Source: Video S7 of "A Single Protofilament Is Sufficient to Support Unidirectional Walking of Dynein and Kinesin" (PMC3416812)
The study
The authors use purified proteins, with no cells, to ask how many protofilaments of a microtubule the motors dynein and kinesin need as a track. They compare ordinary microtubules with zinc-sheets: flat tubulin polymers whose neighbouring protofilaments are anti-parallel and face opposite sides, so that motor binding sites are expected to be exposed on only one protofilament, at one edge.

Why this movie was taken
It is one of a set of surface assays testing each polymer on each motor. Here zinc-sheets assembled from porcine brain tubulin, not fixed with glutaraldehyde, lie over glass coated with recombinant rat kinesin-1 dimers (RK430-Avi, tethered through biotin and streptavidin), in buffer with 1 mM ATP. Dark-field microscopy, single greyscale panel, no fluorescent label: objects that scatter light appear bright on a dark background. Playback is 40 times real speed; the frame interval is not stated and no clock is printed. Yellow scale bar 2 µm.

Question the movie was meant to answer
What do zinc-sheets do on a kinesin-coated surface, and if they change position, what path and shape do they take?

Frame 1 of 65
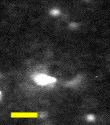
Purified kinesin-1 dimers, held to the glass through biotin and streptavidin, face zinc-sheets of brain tubulin in 1 mM ATP. The motors are too small to see here; contrast comes from scattering, so more polymer mass looks brighter. On ordinary microtubules, each kinesin head binds tubulin, hydrolyses ATP and steps 8 nm toward the plus end, so anchored motors push the filament along with its minus end leading. A zinc-sheet tests how little track is enough. Its alternating anti-parallel protofilaments should leave motor sites exposed on only one edge protofilament, so any steady gliding would suggest that a single protofilament can serve as a track. Force applied along one edge could also, I would guess, turn or bend the sheet.

At the start, a strongly scattering body about 2 µm long lies on the surface, probably a thick, folded or bundled sheet or a tubulin aggregate. Beside it, a dimmer curved strip about 1.5 µm long could be a thinner sheet, or part of the same polymer bending out of focus. The compact round spots elsewhere are probably small fragments or aggregates. One frame cannot show whether kinesin has engaged any of them; directed displacement, rather than Brownian jitter or flow carrying everything together, would be the evidence.

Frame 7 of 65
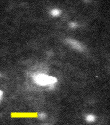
Kinesin is now probably driving a zinc-sheet along a tightly curved path. The dim strip is a separate sheet, not part of the bright body as I had allowed: it leaves that body's side and travels about 3.5 µm around an arc of roughly 1.5-1.7 µm radius, turning counterclockwise through about 135°. It advances about 0.6 µm per frame on average and never reverses, with the same end always leading and its long axis close to the direction of travel. The bright body and round spots stay put, arguing against flow, while the persistent heading argues against Brownian drift or swivelling about one tether.

If kinesin is the driver, the leading end should be the minus end of the protofilament it uses. The sheet also bows along its path, convex outward. Off-centre force from motors on one edge could bend and steer it, or the sheet's intrinsic curvature could set the arc; these frames cannot separate the two.

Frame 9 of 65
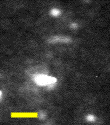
Kinesin is probably still pulling the sheet forward from the same end. The sheet advances about 0.6 µm in each frame step, close to its earlier pace, while the large aggregate and round spots stay in place. That steadiness suggests motors engage its track without long pauses, though the frames cannot show how many. The sheet turns only a further 25° or so counterclockwise, so this stretch of the arc is wider, with a radius of roughly 2.5-3 µm.

The sheet is bowed gently, the leading part bending inward and the rest following, with no obvious change in overall length. This shallow bow roughly matches the shallow path, as expected if the sheet slides lengthwise along its own curve rather than pivoting about a fixed tether. An intrinsically curved sheet would do this, and so would motors pulling along one edge and continually steering the leading end inward, so the cause of the turning remains open.

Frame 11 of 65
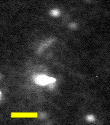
Kinesin is probably still driving the sheet forward with the same end leading. The sheet's centre advances about 1.2 µm over two frame steps, near its earlier pace, and its axis turns another 40° or so counterclockwise. The path has now passed roughly half a loop, its local radius tightening to about 1.7 µm, and the sheet heads back toward the stationary aggregate.

The front is less steady than the rear. Midway, the leading half spreads into a faint, blurred band that veers slightly outward while the rear stays sharp and bright; by the end the front has swung inward and the sheet is bowed a little more than before. In models of microtubule gliding, the tip beyond the foremost motor fluctuates until another motor binds it (PMC8866476). A similar loose, perhaps tilted, front could explain this, though motion during the exposure would also blur it. Regaining the same turn afterward suggests a persistent bias, either built-in curvature or edge-applied force, rather than chance tip capture alone.

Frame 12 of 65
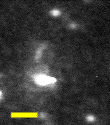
Kinesin probably keeps pushing the sheet along the same loop, with no sign that the motors paused or that the sheet changed direction. Its centre advances about 0.7 µm in this step, near its earlier pace, and its axis turns roughly another 25-30° counterclockwise, a local radius near 1.5 µm. The sheet's middle now lies close to where its leading tip was, so the body is mostly following its tip rather than swinging about a tether.

The inward bow deepens slightly as the path tightens: the front half points more steeply toward the stationary aggregate than the rear half does. The body's curvature is thus changing together with the path's, which a single fixed curve would not do, and which fits a flexible sheet bent by the motors that hold it. The sheet also looks a little broader and shorter, probably from tilt or motion blur rather than lost tubulin. Its tip is now within about 1 µm of the aggregate, but contact is not visible.

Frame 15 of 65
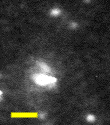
Kinesin probably carries the sheet through the last part of its first loop and brings it back beside the stationary aggregate. The same end leads, and the sheet's axis turns another 80° or so counterclockwise, making roughly 310° in total. Its centre moves about 1.3 µm over three frame steps, so the radius tightens to about 1 µm. The sheet bows most strongly in the first two steps, its front curving inward while the brighter rear still points along the old heading, and then it straightens along the aggregate's flank. A bow that deepens and relaxes favours a flexible sheet over a rigid arc of fixed curvature.

Most of the turn comes in the first two steps. The sheet advances 0.4-0.5 µm in each of the three, a little below its earlier average, and does not stall as it arrives. It only appears shorter and broader in the last because the aggregate's glare covers its near side; the strip beside the aggregate is still at least 2 µm long. The glare hides any contact.

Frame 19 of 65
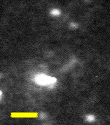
Kinesin probably still has hold of the sheet, which completes its first loop and starts another without stalling against the aggregate. The front slides out along the aggregate's flank, and the whole sheet then clears it with the same end leading, having turned roughly another 80° counterclockwise, just over one full turn in total. The centre advances about 0.5 µm per step alongside the aggregate and nearly 0.7 µm in the last step, so the aggregate neither held nor clearly slowed it.

The sheet lies almost straight along the flank at first and becomes more bowed as it leaves, again favouring a flexible polymer over one locked into a fixed arc. The aggregate may have deflected the tip here, but the turn continues after separation, so collision alone cannot explain it. The sheet also scatters less than half as much light as it did on arrival, and looks shorter. Tilt or defocus is likelier than loss of tubulin, since it was as dim in the first few frames and brightened soon afterward.

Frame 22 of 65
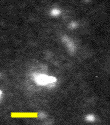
Kinesin probably drives the sheet into a second loop at its usual pace. Over three frame steps its centre moves about 0.5-0.6 µm each. The same end leads and the sheet turns another 80-85° counterclockwise, on a radius near 1.2 µm, with most of that turn in the first step.

This turn happens well clear of the aggregate, so a collision cannot be causing it. The repeated handedness suggests a bias belonging to the sheet itself. A track on only one edge would put the motors' force off-centre on the same side each time, though built-in curvature could also keep the sense of turning constant.

The sheet is sharply bent during that first step, then the bend relaxes to a gentle outward bow. That changing shape favours a flexible sheet over a rigid arc. It also brightens back to roughly what it scattered beside the aggregate, and lengthens, so the dimming as it cleared the aggregate was probably tilt or defocus rather than tubulin loss.

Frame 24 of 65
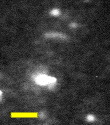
Kinesin probably keeps driving the sheet around its second loop at a steady rate. Its centre moves about 0.6 µm in each of the two steps, with the same end leading and no pause. The axis turns another 50° or so counterclockwise on a radius near 1.3 µm, bringing the total to almost one and a half turns. With the sheet still well away from the aggregate, this weighs further against collision as the cause of the turning.

The sheet straightens midway, then bows gently outward, front again turned inward ahead of the rear. Its body now bends only about 30° along its length, clearly less than its path does. A rigid arc sliding along its own curve would match the path, so the sheet is probably being steered, with its rear slipping sideways a little. That would be easier if few motors hold it, though their number cannot be seen.

The sheet also looks thinner and slightly longer, probably from a change in tilt or bending rather than growth.

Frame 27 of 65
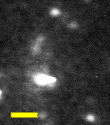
Kinesin probably keeps the sheet gliding around its second loop, now turning it back toward the stationary aggregate for a second approach. The same end leads, and the centre moves roughly 0.5-0.6 µm in every step. The axis turns another 75° or so counterclockwise on a radius near 1.3 µm, for about 1.65 turns in total. The tip is still more than 1 µm short of the aggregate, so this bend also needs no collision.

The bow deepens midway: the front points steeply inward while the rear still lies along the older heading, then the rear swings into line. The bend has moved back through the body, as expected of a flexible sheet whose tail follows a path set by its front. What biases that front remains open: motors gripping one edge, or a built-in curve. The final broader, dimmer outline probably reflects tilt, defocus or motion blur rather than tubulin loss, since the length hardly changes.

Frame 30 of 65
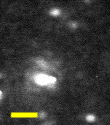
Kinesin probably carries the sheet through the end of its second loop, back to the flank of the stationary aggregate that it reached near frame 15, so a circuit takes roughly 15 frames. The same end leads, and the axis turns another 85-90° counterclockwise, for about 1.9 turns in total on a radius near 1.1 µm.

The front again turns first: it swings inward as a faint band while the brighter rear keeps nearly its old heading, then the rear follows and the sheet straightens along the flank, as it did on the first pass. The turn starts before the sheet reaches the aggregate, so the aggregate is not needed to trigger it.

The centre moves about 0.5-0.6 µm in every step, including the last, so kinesin keeps its pace beside the aggregate. The front is faint, probably tilted or blurred, and the aggregate's glare prevents any judgement of contact.

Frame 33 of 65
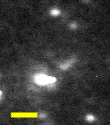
Kinesin probably drives the sheet past the aggregate again and into a third loop, with the same end leading. Its centre moves about 0.7, 0.55 and 0.45 µm in the three steps; that modest decline stays within the ordinary step-to-step variation, so it need not mean fewer engaged motors. The aggregate again fails to hold the sheet.

The axis turns roughly another 60° counterclockwise, for just over two turns in total. The sheet slides along the flank as a long, nearly straight band with its rear still in the aggregate's glare, then clears it. It finally looks shorter and more bowed, with a bright rear and faint tip; tilt or motion blur is likelier than tubulin loss. Repeating both the route and the handedness favours a lasting asymmetry in the sheet, though not one specific cause.

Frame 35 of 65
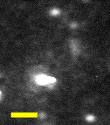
Kinesin probably keeps up its drive as the sheet leaves the aggregate. The centre moves about 0.7 µm in each of the two steps with the same end leading, toward the upper part of its usual range.

The sheet's axis turns another 75° or so counterclockwise on a radius near 1.1 µm, for about 2.3 turns in total. It is moving away from the aggregate and has not reached the stationary spot ahead, so neither object needs to steer it. The third loop thus keeps the earlier handedness, as a built-in curve or motors on one edge would predict.

The sheet first keeps its length with its front turned more steeply than its rear, then the rear swings round. It ends shorter, broader and with a faint tail, more likely tilt, defocus or motion blur than tubulin loss.

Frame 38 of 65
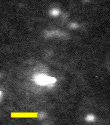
Kinesin probably drives the sheet through the middle of its third loop without a pause. The same end leads, and the centre moves about 0.5, 0.6 and then nearly 0.9 µm in successive frame steps. The axis turns roughly another 60-65° counterclockwise on a radius near 1.7 µm, for nearly two and a half turns in total. This part of the circuit was also relatively wide on the two earlier loops, so the turning bias is steady in sense but not in strength.

The sheet passes inside the small stationary spot, with a narrow dark gap between them, and the spot does not shift. Contact with it therefore need not explain this bend, though a brief touch at the faint edge cannot be excluded.

Again the front swings inward as a thin, faint band while the broader, brighter rear lags, then the rear comes into line. The sheet ends gently bowed and about 2 µm long, probably by flattening or straightening rather than tubulin growth. Whether motors on one edge or a built-in curve biases the turn is still unresolved.

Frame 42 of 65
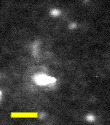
Kinesin probably keeps the sheet gliding through the end of its third loop and back toward the stationary aggregate, nearly as it did at frame 27, so a circuit still takes about 15 frames. The same end leads, and the centre moves about 0.4-0.6 µm per step without a clear pause. The axis turns another 90-105° counterclockwise on a radius near 1.1-1.3 µm, for about 2.7 turns in total. Such a repeatable circuit fits a stable asymmetry in the sheet better than chance encounters with motors.

The sheet is almost straight at first and then bows increasingly as the path tightens, its front pointing inward ahead of the rear. A faint patch inside the loop has stayed at the same place since the first frames; no link to the sheet is visible, and their separation falls from about 1.5 to 1 µm, arguing against a fixed-length tether. The sheet's shorter, dimmer final outline is probably tilt, defocus or blur, since similar changes reversed earlier. The cause of the turning bias remains open.

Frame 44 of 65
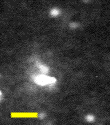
Kinesin probably brings the sheet back to the aggregate's flank for a third time, close to the 15-frame rhythm of the earlier circuits. The same end leads, and the axis turns about 35-40° counterclockwise, for roughly 2.8 turns in total. The centre moves about 0.4 µm in the first step and nearer 0.9 µm in the second, although brightening of the front may exaggerate that second advance.

The front now scatters strongly while the rear fades into a faint tail, reversing the faint-front, bright-rear pattern seen before. The front may have tilted edge-on, folded or come into better focus as it bent, with the aggregate's glare adding to it; tubulin gain is unlikely this fast. Front and aggregate nearly merge, so contact is possible but unresolved, and the aggregate does not move. The faint patch inside the loop stays in place, so the sheet is not carrying it.

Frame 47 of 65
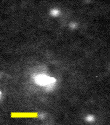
Kinesin probably keeps moving the sheet into the aggregate, but this third pass no longer follows the earlier route. For two steps the sheet still lies as a strip over 2 µm long against the near flank, advancing about 0.5 and then 0.3 µm. Much of it merges with the aggregate's glare, leaving only a broad and then a small triangular remnant that is easy to see. The sheet therefore shortens in appearance rather than in fact.

In the last step the strip disappears. The near flank keeps only a faint haze, the forward side where the sheet slid out before is dark, and a small patch brightens on the far side. The sheet has probably passed over or under the aggregate, with its front emerging there. A shift in the aggregate's own scatter remains possible, as does detachment of the sheet out of focus. Disassembly within one step is unlikely. Heading and leading end cannot be read in that last frame.

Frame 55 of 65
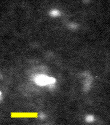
Kinesin probably drove the sheet across the aggregate and now carries it into a fourth loop. A strip nearly 2 µm long slides out of the patch on the far side and separates, leaving that patch smaller. This supports the crossing I proposed at frame 47 and makes detachment or disassembly unlikely, although the passage over or under the aggregate was hidden. From arrival to clearing, the centre covers about 3 µm in six or seven frame steps, close to its usual pace. The aggregate therefore altered its route more than its speed: the strip emerges pointing almost as it did on arrival, whereas it would normally have turned by about 120° over that time. Something about crossing the aggregate, perhaps its bulk guiding the sheet or a loss of contact with the kinesin-coated glass, evidently overrode the turning bias.

Once out, the sheet advances about 0.55-0.65 µm per step without a pause, and counterclockwise turning resumes at once. Its axis turns roughly 115-130° on a radius near 1.5 µm, and the front finally hooks inward ahead of the rear. The aggregate thus shifted the loop's position but not its handedness or approximate radius, which strengthens the case for a bias built into the sheet, through edge-only motor sites or intrinsic curvature.

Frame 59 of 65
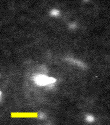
Kinesin probably continues to drive the sheet around its fourth loop, with the same end leading. The centre moves about 0.4-0.5 µm in every frame step, a little slower than just after the sheet left the aggregate but without a pause. The axis turns roughly 70° counterclockwise on a radius near 1.4 µm. The sheet remains more than 1 µm from the aggregate, so the turning bias that survived the crossing again needs no contact to sustain it.

The inward hook at frame 55 may not have been the leading tip, as I took it to be. One step later the front extends past it, while a faint arm lingers on the inner side and then fades. That arm could be a loose or tilted part of the sheet, or a separate out-of-focus object. The sheet then sharpens into a gently bowed strip about 1.7 µm long, probably by flattening or coming into focus rather than growing. Here the turn is smooth, so it supports front-led steering less clearly than the earlier sharp bends.

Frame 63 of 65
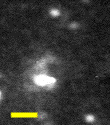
Kinesin probably brings the sheet back to the aggregate, still turning counterclockwise with the same end leading. The centre moves about 0.5 µm in each of the first two steps and roughly 0.8-0.9 µm in each of the last two, though brightening of the front may exaggerate the later advance. The axis turns only about 50°, so the path is clearly wider here, with a radius nearer 2.5 µm.

The front turns first: it reaches ahead as a faint band, then brightens and hooks toward the aggregate while the rear fades to a short tail. This restores support for front-led steering after the smoother turn at frame 59. The brightening is probably tilt, bending or overlap with a faint stationary haze, not tubulin gain.

The sheet returns about 19 frames after its third arrival, against roughly 15 before. Its average pace is unchanged, so the longer circuit reflects the longer route, straight across the aggregate and then around a wider arc. Its front now merges with the aggregate's glare, so contact is possible but unresolved.

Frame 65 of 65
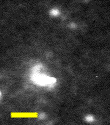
Kinesin probably keeps pulling the sheet to the very end, drawing it front-first around the aggregate's flank for a fourth time. The centre advances about 0.45 µm per step and the sheet turns a further 40° or so counterclockwise, swinging more steeply beside the aggregate. Only about 1 µm stands clear, but allowing for the glare the strip is still about 2 µm long, lying close against the aggregate, so tubulin loss is unlikely. The strip brightens as it bends, as if tilting or folding, and the faint patch left where the rear had been is the stationary haze seen inside the earlier loops. The front is largely hidden, so whether the sheet will skirt or cross the aggregate is unknown.

Across the movie, the sheet turns a little over three and a half times in one sense, with only the crossing interrupting it, and with the same end leading wherever it can be followed. Such sustained gliding fits kinesin using a single edge protofilament, but the movie shows neither the motors nor their binding sites. Edge-applied force and built-in curvature remain possible causes of the turning.

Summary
Kinesin-1 fixed to the glass probably drives a flat zinc-sheet by stepping along its tubulin, using ATP. On microtubules, kinesin steps toward the plus end, so the minus end leads. Here neither motors nor polarity are visible, and with no clock I give times as frames.

From frame 1, a strip about 1.5-2 µm long glides counterclockwise, averaging nearly 0.6 µm per frame step and never visibly stopping. It returns to a stationary aggregate near frames 15, 30 and 44, and keeps curving well away from it, on a radius averaging about 1.4 µm. Its pace beside the aggregate is the same as elsewhere. At frames 44-47 it merges with the aggregate and disappears; by frame 49 a similar strip is sliding out of the far side on almost the same heading, so it probably crossed without turning. Counterclockwise turning then resumes and brings it back around frames 63-65, where its front is hidden. The same end leads wherever the sheet can be followed, and the stationary spots argue against flow.

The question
The movie answers the question clearly for this sheet, but only partly for zinc-sheets in general. The sheet glides, follows a nearly circular path of one handedness and turns a little over three and a half times in all. Its body ranges from nearly straight to sharply bent, bowed most clearly around frames 12-14, 20, 25-28 and 40-42. Its position at frames 47-48 is largely inferred.

The study's companion movies put this in context. Microtubules on kinesin follow relatively straight tracks, while a glutaraldehyde-fixed zinc-sheet on kinesin and a zinc-sheet on dynein also circle. Curved gliding therefore goes with the sheet more than with kinesin. In other work, protofilament bundles split from microtubules also glide on kinesin along strongly curved paths (PMC5175155), so an open, asymmetric polymer may be enough.

The movement fits kinesin using one edge protofilament, but the movie cannot show which protofilament is used. It has one moving sheet, no polarity mark and no ATP-free comparison, and it does not separate edge-applied force from built-in curvature.

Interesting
1. The turning sense persists through every loop and resumes after the probable crossing. This suggests a lasting asymmetry in the sheet (fairly sure), from edge-only motor sites or intrinsic curvature (unsure which). It is not absolute: the fixed sheet in the companion movie circles counterclockwise, then runs clockwise after meeting a stationary object, tracing a figure eight, perhaps because it flipped or was redirected. Polarity-marked sheets could be scored for handedness and radius, and compared with their shape when detached or without ATP.

2. The sheet's bow deepens and relaxes, and is usually strongest where the path turns most sharply. The sheet is probably flexible rather than locked into one arc (moderately sure; tilt and blur also alter its outline). Whether a loose front steers it, with the rear following, is less certain. Kinesin density could be varied and faster imaging used to see which part turns first.

3. The aggregate changes the sheet's route but hardly its pace: on the third pass the sheet probably crosses it with its turning suspended for about five frames. Obstacles may override the bias by guiding the sheet or lifting it off some motors (tentative, since the crossing is hidden). Labelled sheets could be imaged in three dimensions as they meet patterned obstacles or motor-free gaps.

